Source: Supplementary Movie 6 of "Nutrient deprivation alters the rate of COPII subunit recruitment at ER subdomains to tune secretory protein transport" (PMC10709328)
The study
The authors use genome-edited human RPE1 cells (immortalized retinal pigment epithelial cells) and live imaging to study how COPII proteins and secretory cargo behave at the ER when nutrients are present or absent.

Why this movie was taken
It is one of three matched movies of a model cargo in control cells (nutrients present, absent for 2 h, absent for 24 h). This is the 2 h condition: cells were kept in Earle's Balanced Salt Solution for 2 h before release. The single grey channel is ss-DsRed, a red fluorescent secretory cargo fused to a mutant FKBP that makes it aggregate in the ER lumen. Adding the ligand SLF dissolves the aggregates so that the cargo can be packaged for export. Live confocal imaging, one panel; 11 frames, with the printed clock running from 0 to 30 min (about 3 min per frame). Time zero is presumably SLF addition, but this is not stated. Scale bar 10 µm.

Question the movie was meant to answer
After release, how does the distribution of the cargo signal in the cell change over time in cells deprived of nutrients for 2 h?

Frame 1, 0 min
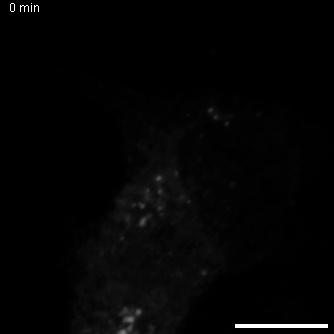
These RPE1 cells hold a secretory cargo, ss-DsRed, inside the ER, and the experiment will test how they move it once it is free to leave. The signal sequence directs the protein into the ER lumen, where its mutant FKBP domains stick together into aggregates too large for export. SLF breaks those contacts. Soluble cargo can then enter ER exit sites, where COPII proteins shape and load the export carriers, and normally travels through the ER-Golgi intermediate compartment to the Golgi beside the nucleus, then to the cell surface. Two hours in Earle's solution removes amino acids and serum but not glucose. In HeLa cells the same solution for up to 2 h activates autophagy and clusters ER exit sites, and ER-to-Golgi transport is inhibited [PMC5424413], so export might be slowed here too.

At 0 min the cell still has its cargo spread through the ER. A faint haze, densest in the cytoplasm beside the nucleus, carries about nine tenths of the signal; discrete puncta and short clumps hold less than a tenth. The puncta gather in a group next to the nucleus, in a clump at the far end of the cell, and in a few spots on the nuclear rim. They are probably ER aggregates, although lysosomes holding degradation-resistant DsRed or already loaded pre-Golgi elements are possible, since no organelle marker is present. The nucleus is almost certainly the large, dim oval, about 12 by 17 µm, outlined by a faint rim like the ER of the nuclear envelope. No compact, Golgi-like accumulation is evident yet.

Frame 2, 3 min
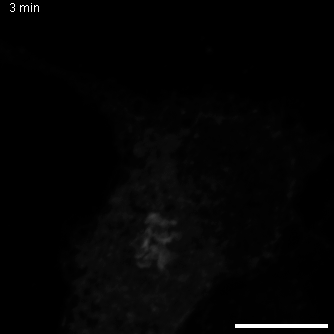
The cell has probably dissolved its ER aggregates and already delivered some ss-DsRed to the Golgi. The puncta are gone, including those on the nuclear rim, and a cluster of curved, interlaced ribbons about 6 µm long now holds the brightest cargo, a shape and juxtanuclear position typical of a Golgi ribbon. Known COPII-dependent export followed by microtubule-based transport toward the cell centre would gather cargo this way, so 2 h without amino acids and serum has not blocked export here. Three minutes is quick for this route, so release may have begun before the printed zero; a focus shift could also hide some puncta and reveal the ribbon.

The fainter cytoplasmic signal now looks mesh-like, with dark gaps, and has hardly dimmed, so most of the cargo is probably still in the ER. The Golgi's gain is similar in size to the signal lost with the puncta, but the much larger ER pool could equally have supplied it. Loss of the puncta throughout the cell favours aggregates over lysosomes. The ER also traces the rim of the dim oval more clearly, which supports reading it as this cell's nucleus.

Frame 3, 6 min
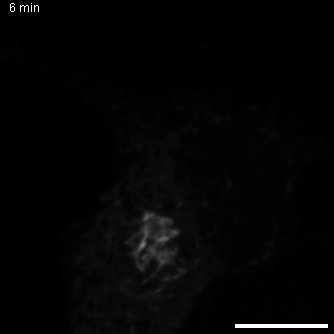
The Golgi of this cell is still filling with ss-DsRed, so the cell is delivering cargo faster than the Golgi passes it on. Its signal has roughly doubled since 3 min: the ribbons are brighter, and segments that looked separate now join into a more continuous network. A soluble luminal cargo would probably spread this way through connected cisternae. The surrounding ER-like mesh looks somewhat fainter, as expected if the ER is supplying this cargo, and no bright aggregates have returned. Together these support continuing ER export after 2 h of starvation, and make a focus shift alone a weaker explanation for the 3 min change.

The Golgi region also now shows thin, curved tubules sweeping past its lower edge, the longest about 8 µm, and fainter ones on the side away from the nucleus. They could be outlying ribbon elements that cargo has just reached, tubules growing from the Golgi, or incoming ER-Golgi intermediates. Only one time point shows them, so their direction of growth is unknown. No cargo is clearly seen leaving for the cell surface.

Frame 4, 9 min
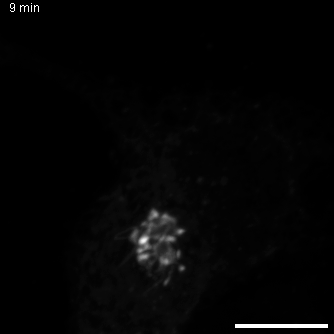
The Golgi of this cell is still accumulating ss-DsRed, about 70% more than at 6 min, but now gathers it into discrete swellings rather than spreading it evenly along ribbons. Knobs roughly 0.5 to 1 µm across, one far brighter than the rest, stand out around the rim, with dimmer membrane still visible between them. Cargo has probably concentrated in dilated cisternal rims or moved on into trans-Golgi compartments. The ribbon itself could instead be breaking up, and without a Golgi marker these cannot be separated. The ER-like mesh has dimmed further, consistent with the ER still emptying into the Golgi.

The long curved tubules below the Golgi are gone, so they were probably transient carriers or extensions rather than stable outlying ribbon. Shorter, straighter tubules have replaced them: one still points out below, beside a bright rod, and others leave the side away from the nucleus. A few spots lie just outside the cluster. A short row of faint puncta overlies the edge of the nucleus; these could be the first post-Golgi carriers or late ER-to-Golgi intermediates, or one carrier caught repeatedly as it moved, since one frame gives no direction.

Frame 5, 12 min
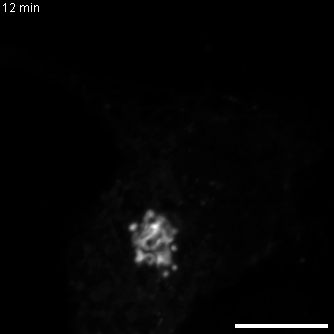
The Golgi of this cell is again holding ss-DsRed along continuous, folded ribbons, with cargo spread through much of its area and the single very bright knob of 9 min gone. This weakens my suggestion that the ribbon was breaking up: the swellings were probably short-lived gatherings of cargo in a connected Golgi that keeps reshaping, although a small focus shift could also expose different cisternae. The Golgi's total is still rising, by more than a third in this interval.

Most of the thin tubules have gone, leaving only faint short lines, and about four round bodies, each roughly 0.6 µm across, now sit just outside the ribbon. Those on one side lie near spots and short rods seen at 9 min, so some have probably rounded up rather than newly formed. They could be large post-Golgi carriers, detached cisternal pieces or late ER-Golgi intermediates.

The ER-like mesh has faded sharply but is not empty: signal outside the Golgi is still about two thirds of its 0 min level. The Golgi therefore holds only about half of the visible cargo, and plenty probably remains to be exported.

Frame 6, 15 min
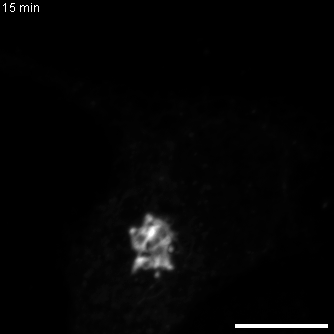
The Golgi of this cell is still gaining ss-DsRed, nearly a fifth more than at 12 min, while the ER-like mesh keeps fading, so export to the surface has not yet outpaced supply. Cargo has concentrated further in one central stretch of ribbon, probably in stacked or overlapping cisternae, while rounded dark gaps now separate the surrounding membranes.

Most of the round bodies outside the ribbon did not travel away. One now touches the rim, another still sits against the side, and of the lower two only one separate body remains, nearer the midline; the other may have joined the new corner of the ribbon. This makes Golgi-linked pieces or late-arriving intermediates likelier than departing carriers, although 3 min gaps prevent certain tracking.

The lower Golgi edge is drawn into pointed corners, one tapering over about 1 µm, as if motors were pulling membrane along microtubules. Beyond it lies a pair of faint tubules, 3 to 4 µm long, and finer ones curl off the side facing the nucleus. Their smooth, continuous outlines suit tubular carriers or Golgi extensions better than residual ER mesh, but their direction is unknown.

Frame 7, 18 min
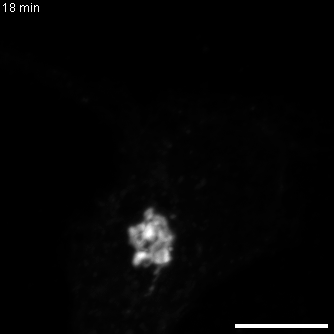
The Golgi of this cell has probably extended ss-DsRed in a tubule brighter than the earlier ones, a candidate for post-Golgi export. A thin process about 3 µm long now runs from just beneath one lower lobe and is uneven along its length, with brighter beads joined by faint stretches. In other cells, kinesins pull such tubules from the trans-Golgi along microtubules before fission cuts them into carriers. A line of separate carriers, or intermediates arriving from the ER, could look the same, and similar tubules at 6 to 15 min came and went without emptying the Golgi. One frame gives no direction.

The round body that sat below the Golgi is gone, and the tubule crosses its former position, so it may have been stretched into the tubule or absorbed. The body at the upper side has blended into the rim, supporting Golgi-linked pieces. The pointed lower corners have relaxed into rounded, cargo-filled lobes, so any pulling there was brief. The Golgi has gained a further eighth or so of its signal, so arrival still exceeds any exit. The ER-like mesh is breaking up into separate faint spots.

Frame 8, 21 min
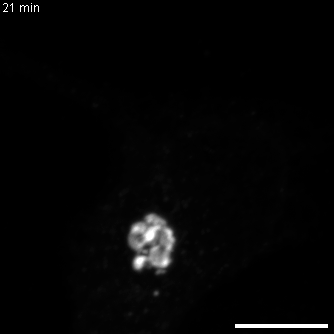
The Golgi of this cell is still filling, and it has probably cut or withdrawn the tubule seen at 18 min. The continuous process is gone, leaving a rod about 1 µm long where its base lay and a round body about 0.5 µm across within 1 µm of its former outer bead. Fission of a trans-Golgi tubule, with both pieces rounding up, would leave this pair. In HeLa cells, though, RAB6 carriers leaving the Golgi move at about 0.9 µm per second [PMC5665954] and would cross the cell within a 3 min gap, so a body still only about 2 µm from the Golgi is either paused or a different carrier, possibly an arriving intermediate.

The Golgi itself has become more compact: its upper knob has merged into a rounded contour, the small bodies along its side are no longer distinct, and cargo fills thicker, smoother folds, including a dense lower lobe. Its total signal is up by about an eighth since 18 min, so any export so far is smaller than what still arrives. Little ER-like mesh is left beyond it, mainly scattered faint spots, which could be ER exit sites, intermediates or carriers.

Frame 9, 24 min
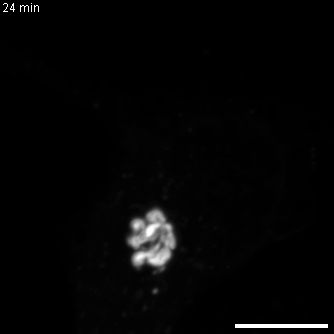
The Golgi of this cell is still gaining ss-DsRed, though more slowly, about 8% in this interval, and is redistributing it among thick lobes, so 24 min after the printed zero it remains the main store of visible cargo. The slowing fits an ER pool that is running down. The ring of membrane on one side has opened into a rounded knob and a separate pointed lobe, while a broad bridge now joins the two lower lobes, whose brightness has become more similar. Cargo has probably flowed through this new connection, although cisternae shifting in depth could give the same picture.

The round body below the Golgi has barely moved in 3 min and is about as bright as before, and a very faint curved strand from the Golgi loops close to it. This weakens my reading of it as a departing carrier: it is more likely tethered or paused, perhaps a Golgi-linked piece, a peripheral ER-Golgi intermediate or an endosome. The rod nearer the Golgi has faded into two faint pieces, which may be breaking up or passing cargo back to the ribbon. Export to the surface therefore remains unproven, and the sparse faint puncta farther out show no obvious increase.

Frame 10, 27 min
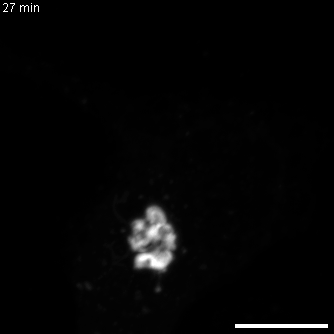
The Golgi of this cell is still slowly gaining ss-DsRed, about 5% more than at 24 min, while concentrating it in one part of the ribbon. The two lower lobes have fused into a thick, bright arch, and the central stretch that was brightest at 24 min is less intense. Cargo has probably flowed through the bridge seen then, although overlapping cisternae could also brighten the arch. A narrow cleft partly separates it from the upper ribbon, but they still appear joined on one side.

The round body below has barely moved, and a straight, faint strand a little over 1 µm long now joins it to the Golgi. This supports tethering, and my 21 min reading of fission may be wrong if a thread too thin to see persisted. Fine curved, partly branched tubules also extend from the side away from the nucleus, and new faint bodies lie nearby and 5 to 6 µm away, with a dotted line leading toward the farther pair. These may be post-Golgi carriers, but their direction is unknown and the Golgi shows no net loss.

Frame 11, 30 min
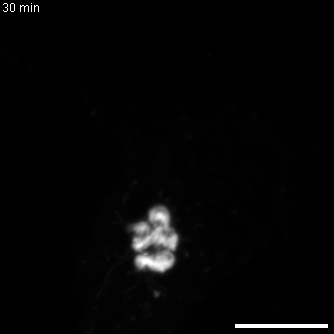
The Golgi is still storing, and slightly gaining, ss-DsRed while it extends a long, well-defined tubule, so some post-Golgi export may be starting without yet outpacing arrival. A thin, curved process about 6 µm long runs from the ribbon's side, near the cleft, toward the area where two faint bodies lay at 27 min. Those bodies are gone, and a faint line already started along this route, so kinesins are probably pulling trans-Golgi membrane along a microtubule, although its direction of growth is not seen. Another lobe tapers outward with fine lines beyond it, and a separate straight rod about 2 µm long lies beneath the Golgi.

The round body remains close by; only broken, faint membrane now lies between it and the Golgi, leaving its tethering uncertain. The arch has filled into a thick lobe, and the upper lobe has brightened, so cargo is still being redistributed.

Over 30 min, this 2 h-starved cell began delivering cargo from ER to Golgi within minutes but kept filling the Golgi to the end, reaching half of the final level only at about 11 min. Signal outside the Golgi fell to about a third of its starting level. Whether starvation slows either step requires the matched movies.

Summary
The ER of these RPE1 cells holds ss-DsRed as aggregates until SLF makes it soluble; COPII-dependent exit sites can then load it for the Golgi. At 0 min the cell holds cargo mostly as an ER-like haze beside its dim, oval nucleus, with less than a tenth in puncta that are probably aggregates. By 3 min the puncta have gone and a juxtanuclear, Golgi-like ribbon holds the brightest cargo. From then to 30 min the Golgi gains cargo in every frame, quickly until about 12 min and then ever more slowly, while the signal outside it falls to about a third, consistent with the ER supplying it. Cargo gathers briefly in rim swellings at 9 min, then spreads again along joined membranes, suggesting a connected, reshaping Golgi. From 15 to 30 min the thin folds become thick lobes that merge and separate. Thin tubules come and go from 6 min on, the clearest at 6, 18 and 30 min; some may be post-Golgi export, but none is seen delivering cargo to the cell surface. Organelle identities rest on shape and position, since no marker is present.

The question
After release, the cargo shifts from ER-like haze and scattered puncta (0 min) to one compact, juxtanuclear, Golgi-like cluster by 3 min. The cluster brightens continuously, reaching half of its final signal at about 11 min, and is still gaining about 5% per frame at 30 min. The frames at 0, 3, 6, 12 and 30 min show this best. The movie answers the question clearly for this cell's ER-to-Golgi step, and only partly overall, because the start of release is uncertain and surface delivery is unresolved. Export is not blocked after 2 h of starvation, but it looks slow. In the matched movies the fed cell's Golgi is half full at about 5 min, peaks around 12 to 21 min and has lost about two thirds of its gain by 30 min as puncta spread through the cell; the 24 h-starved cell is half full at about 6 min and is emptying by 30 min. One cell per condition, with different amounts of cargo, cannot prove that starvation is the cause.

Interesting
1. The Golgi changes from thin folds around dark gaps (15 min) to thick, smooth lobes (24–30 min). Cargo load may be swelling or merging cisternae, or brighter signal may only make them look thicker. The shape change is clear, its cause uncertain. Cis- and trans-Golgi markers with volume imaging or correlative electron microscopy would test this.

2. The Golgi is still filling at 30 min, when the fed cell's Golgi has largely emptied. Slower arrival from the ER probably explains most of this, since filling is late from the start; slow post-Golgi exit may add to it. In HeLa cells, amino acid starvation inhibits ER-to-Golgi transport, with ULK1 phosphorylating Sec23A [PMC5424413], but nothing here reports that mechanism. The cell in Supplementary Movie 8, released in acute starvation with extra GFP-Sec23b, is half full at about 3 min and peaks by 9 min, which fits a COPII limit. Many cells per condition, longer movies and a secretion assay would separate entry from exit.

3. A round body stays about 2 µm below the Golgi from 21 to 30 min, with a faint strand near it at 24 min and joining it at 27 min. It may be a tethered Golgi piece, an ER-Golgi intermediate or an endosome. I am moderately sure it is the same body. Faster imaging with ERGIC-53, trans-Golgi and endosome markers, plus photobleaching it to test for refilling, would identify it.

